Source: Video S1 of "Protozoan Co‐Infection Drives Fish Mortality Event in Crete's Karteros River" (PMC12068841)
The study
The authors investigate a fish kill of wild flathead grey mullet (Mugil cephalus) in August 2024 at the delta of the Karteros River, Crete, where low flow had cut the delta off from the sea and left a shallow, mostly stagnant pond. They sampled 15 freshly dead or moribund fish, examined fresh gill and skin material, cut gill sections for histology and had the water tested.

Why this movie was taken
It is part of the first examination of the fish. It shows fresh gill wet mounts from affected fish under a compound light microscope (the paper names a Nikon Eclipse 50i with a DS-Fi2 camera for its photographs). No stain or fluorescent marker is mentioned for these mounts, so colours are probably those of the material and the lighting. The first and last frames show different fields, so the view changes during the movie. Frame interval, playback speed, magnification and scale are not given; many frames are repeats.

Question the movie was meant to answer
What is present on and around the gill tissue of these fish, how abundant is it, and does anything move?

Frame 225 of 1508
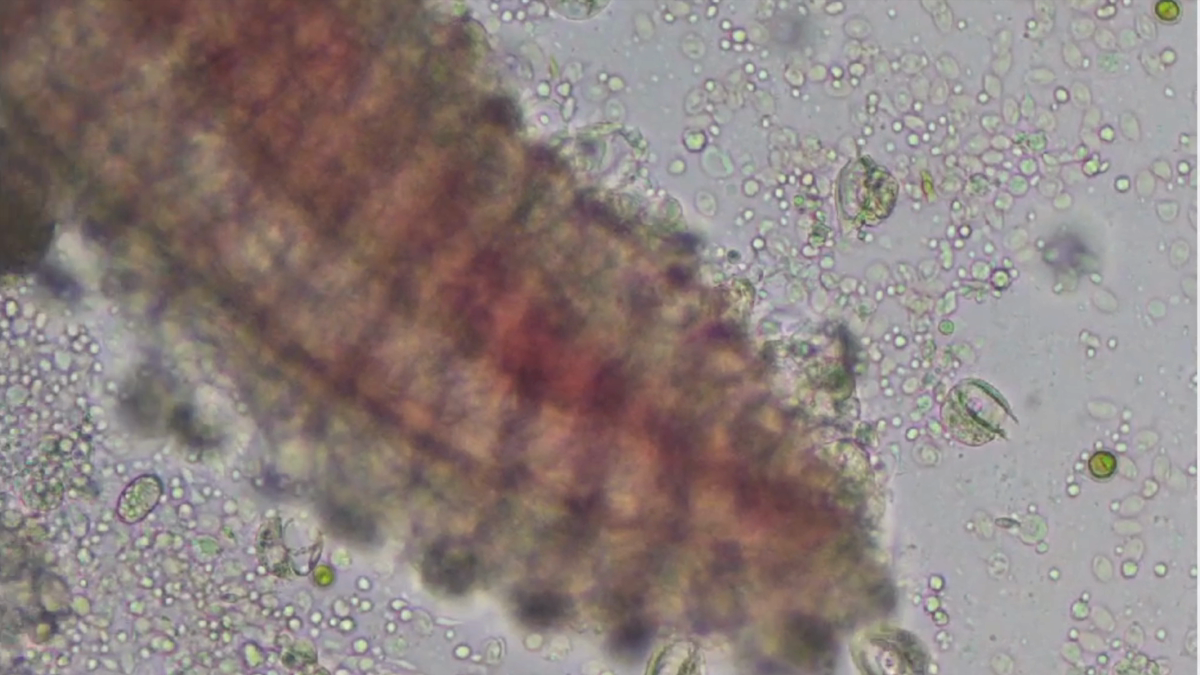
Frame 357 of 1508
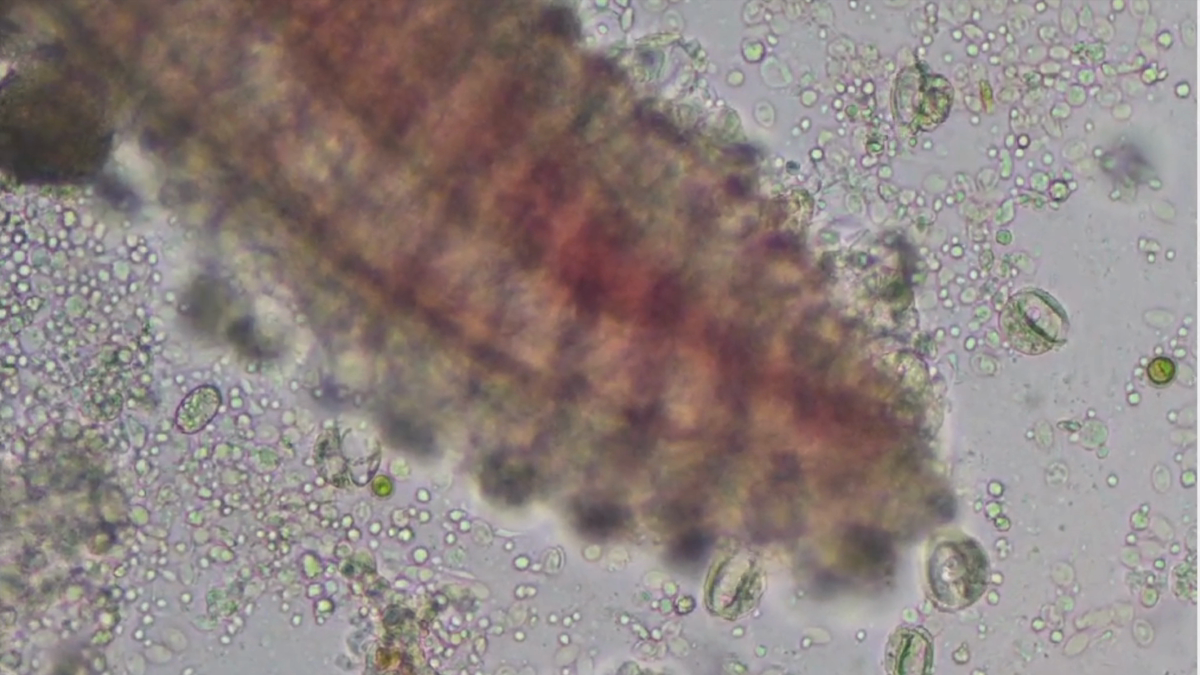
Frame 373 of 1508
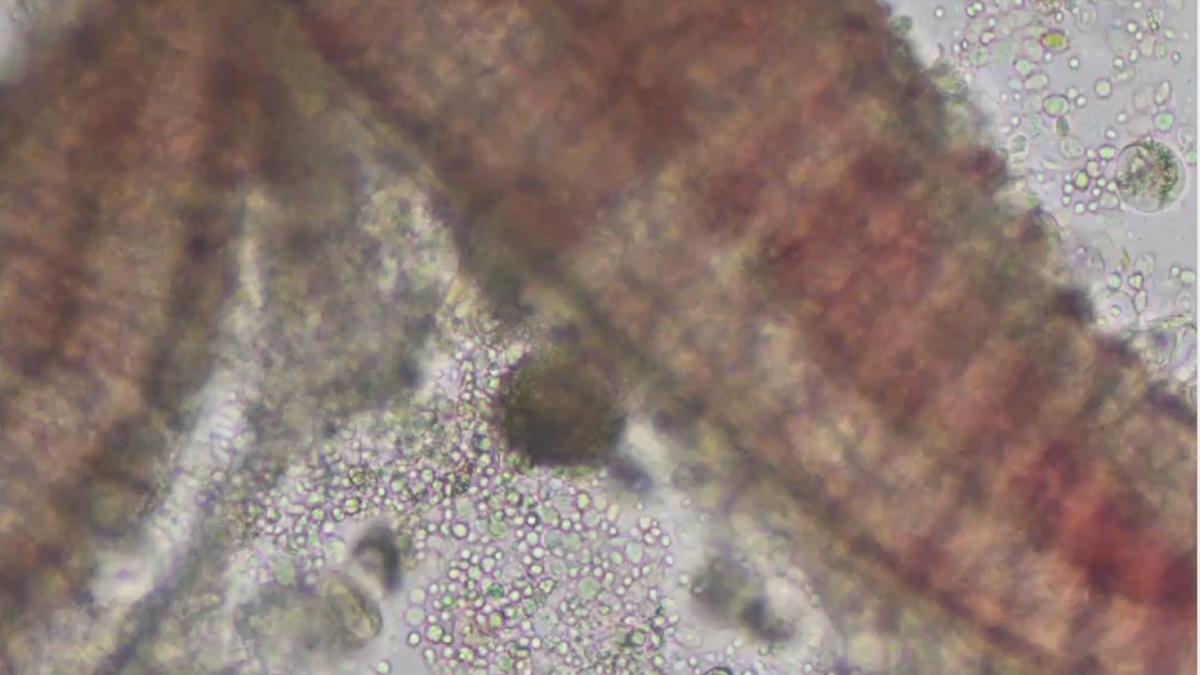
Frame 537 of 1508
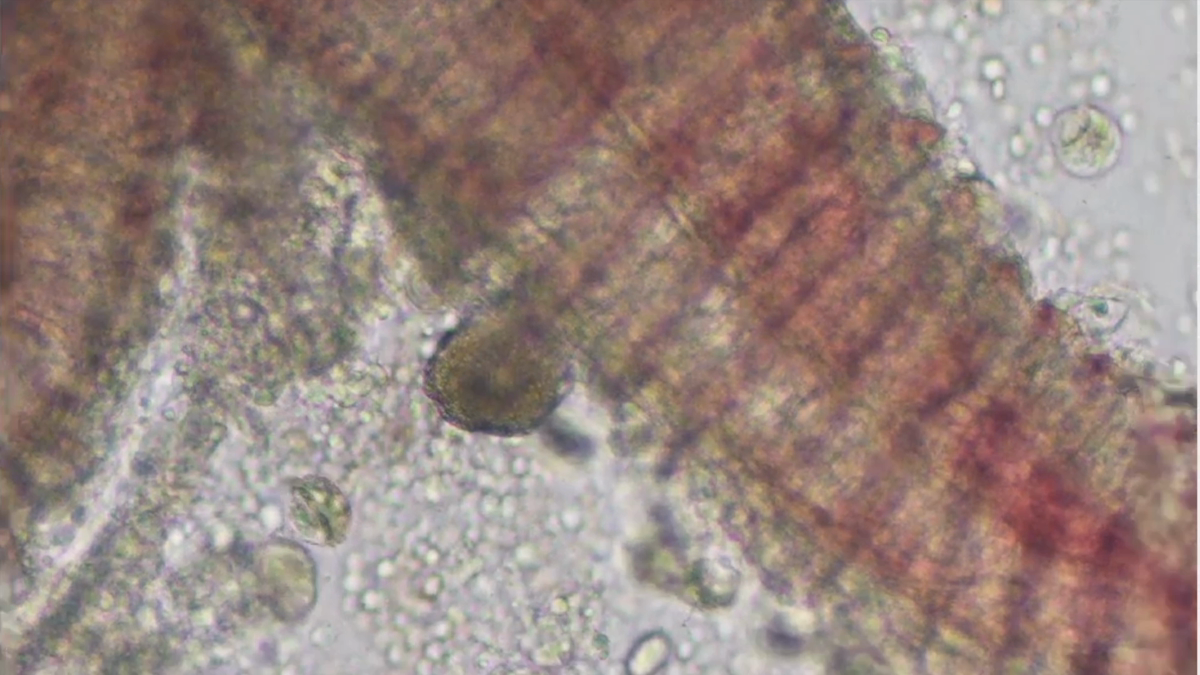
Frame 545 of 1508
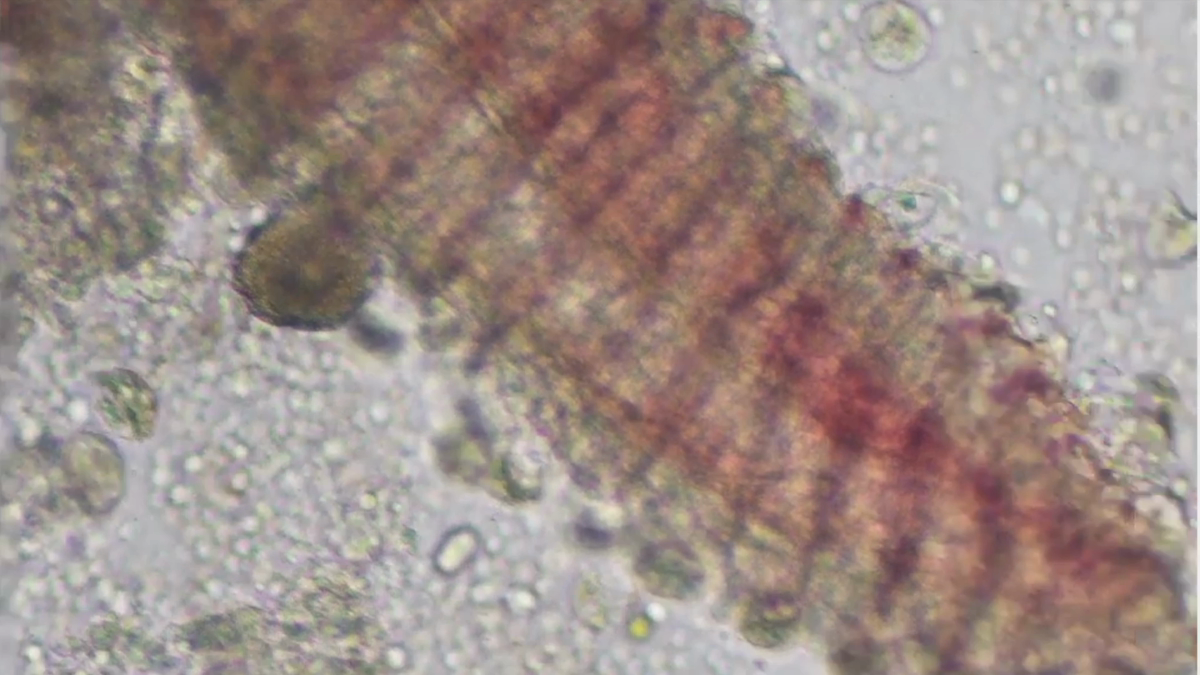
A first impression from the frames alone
Ciliate-like cells work continuously in place but none travels. Seen: these cells repeatedly change outline or internal texture while adjacent blood cells, algae and tissue hold still. The cell beyond the first tip alternates between a closed oval and an open-rimmed dome, and its internal vacuole stays put. Established: trichodinids beat rings of cilia around an adhesive disc and normally spin and glide. Inference: the cells could be held by disc, mucus or coverslip, be failing after sampling, or be a different ciliate with a flapping edge. The complete lack of travel by many apparently active cells is not explained by the trichodinid guess alone.

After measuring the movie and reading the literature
Gill ciliates beat their fringe without travelling
On fresh gill pieces from mullet of a fish kill, 10 of 11 followed disc-shaped ciliates kept moving in place and none travelled by even a fifth of its own width during short steady stretches, as expected of live parasites that are attached or trapped in a slide preparation.

What holds these cells in place was not tested and cannot be from this movie: there is no mount without coverslip pressure, no fresh control and no second movie. What can be said is what they do.

I followed 11 grooved or domed cells at the first filament tip, in the cleft, on the outer flank and on the epithelium of the separate field. Ten of 11 change clearly more than inert neighbours at steady focus; the defocused eleventh does not exceed nearby blood cells. None of the 11 travels in windows of 22-88 frames: ten shift by 4 pixels or less, and one by 12, against widths of about 80-100 pixels. An artificial glider would have appeared as a long streak. The first reader's observation therefore stands for short, steady stretches. Part of what was listed is refocusing: the abrupt change of the epithelial cell near frame 1132 and much of the cleft sequence.

In one cell, beyond the tip, the moving part can be resolved. Dome, disc band and vacuole stay fixed. A fold appears on one side of the thin skirt while the opposite edge lengthens, closes and draws back, returning about every 12 frames. 'Closed oval' and 'open dome' are phases of one fringe. The period may be aliased. This cell neither travels nor turns. That is not true of all: the cell at the tip slowly reorients from flat to upright, and three others change enough that slight turning is possible.

The best explanation is ordinary. The paper identifies the cells as Trichodina, shows the same dome, disc and skirt in side view, and reports them on epithelium and on Amyloodinium trophonts. Trichodinids carry a dense ciliary wreath around the disc, and fixed ones are said to keep moving against the epithelium. Live ones attached, lodged in debris or pinned under glass should look like this (inference). The resolved cell lies on edge, so its disc is not on the slide; with little mucus reported, debris or glass is likelier. No flow was found beside it, although artificial specks were detected, so beating may be weak, confined or lacking tracers. Failing cells are possible; a different ciliate is unnecessary.

The source paper does not describe the motion, and the nearest paper I opened, PMC11505340, has only a general statement. What remains new is a small count and one described cell, so interest is low.

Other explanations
1. Focus or compression artefact as the whole effect (3%): excluded as the main cause by steady-focus windows and inert neighbours; it does explain the large change at 1132 and part of the cleft sequence.
2. Whole-body turning in place: 10% for A, whose vacuole and texture stay fixed (late match 0.98 at 0 degrees; a 10-degree turn would give 0.79). Shown as slow reorientation for B. Fast spinning about the disc axis is not tested in the other cells.
3. Failing cells after sampling or in hypoxic water (20% as a contribution): A beats regularly with no visible decline, but the clip is short and there is no fresh control.
4. A different ciliate with a flapping edge (4%): side view, size relative to trophonts and Figs 1A,C,D fit Trichodina; denticles are not resolved in the movie.
5. A special holding or feeding state without gliding (5%): not excluded, but nothing separates it from trapping.

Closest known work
PMC11505340 (opened at passages; nearest for behaviour): says that trichodinids firmly fixed on the host make circular suction movements on the epithelium. Same: active while fixed. Differs: a general statement, no movie or measurement.
PMC12068841 (opened, source): same cells, attachment and fringe in still pictures; motion not described.
PMC13198607 (opened at passages): aboral ciliary wreath of Trichodina chlorophora with locomotory and marginal rings, cilia 12-15 um; same structure, but swimming individuals and no beat analysis.
PMC13629456 (opened at passages): trichodinids as motile peritrichs with an aboral disc; no stationary beating in the passages read.
PMC12517402 (abstract only): ciliary beating in an immobilised Tetrahymena.
Left as new: only the count and the description of fringe phases in one held cell.

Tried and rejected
Focus as the whole cause: rejected with steady-focus windows. Codec refresh as the cause of periodicity: inert regions mostly lose correlation smoothly; the trophont beside the epithelial cell has a faint shoulder (0.27 to 0.29 and 0.35-0.38), so weak return peaks at that site are not relied on. A traveller missed by median maps: maximum maps with an artificial glider found none, but the glider was an opaque, easy target, and pans and refocusing were left out. Flow beside A: none, with artificial specks as positive control. In-plane turning: control rotations of 5-40 degrees lower the match as they should. Template search was limited to 40 px. True beat frequency: not recoverable. Six literature searches found no movie-based study of held trichodinids; the search covers open titles and abstracts only.

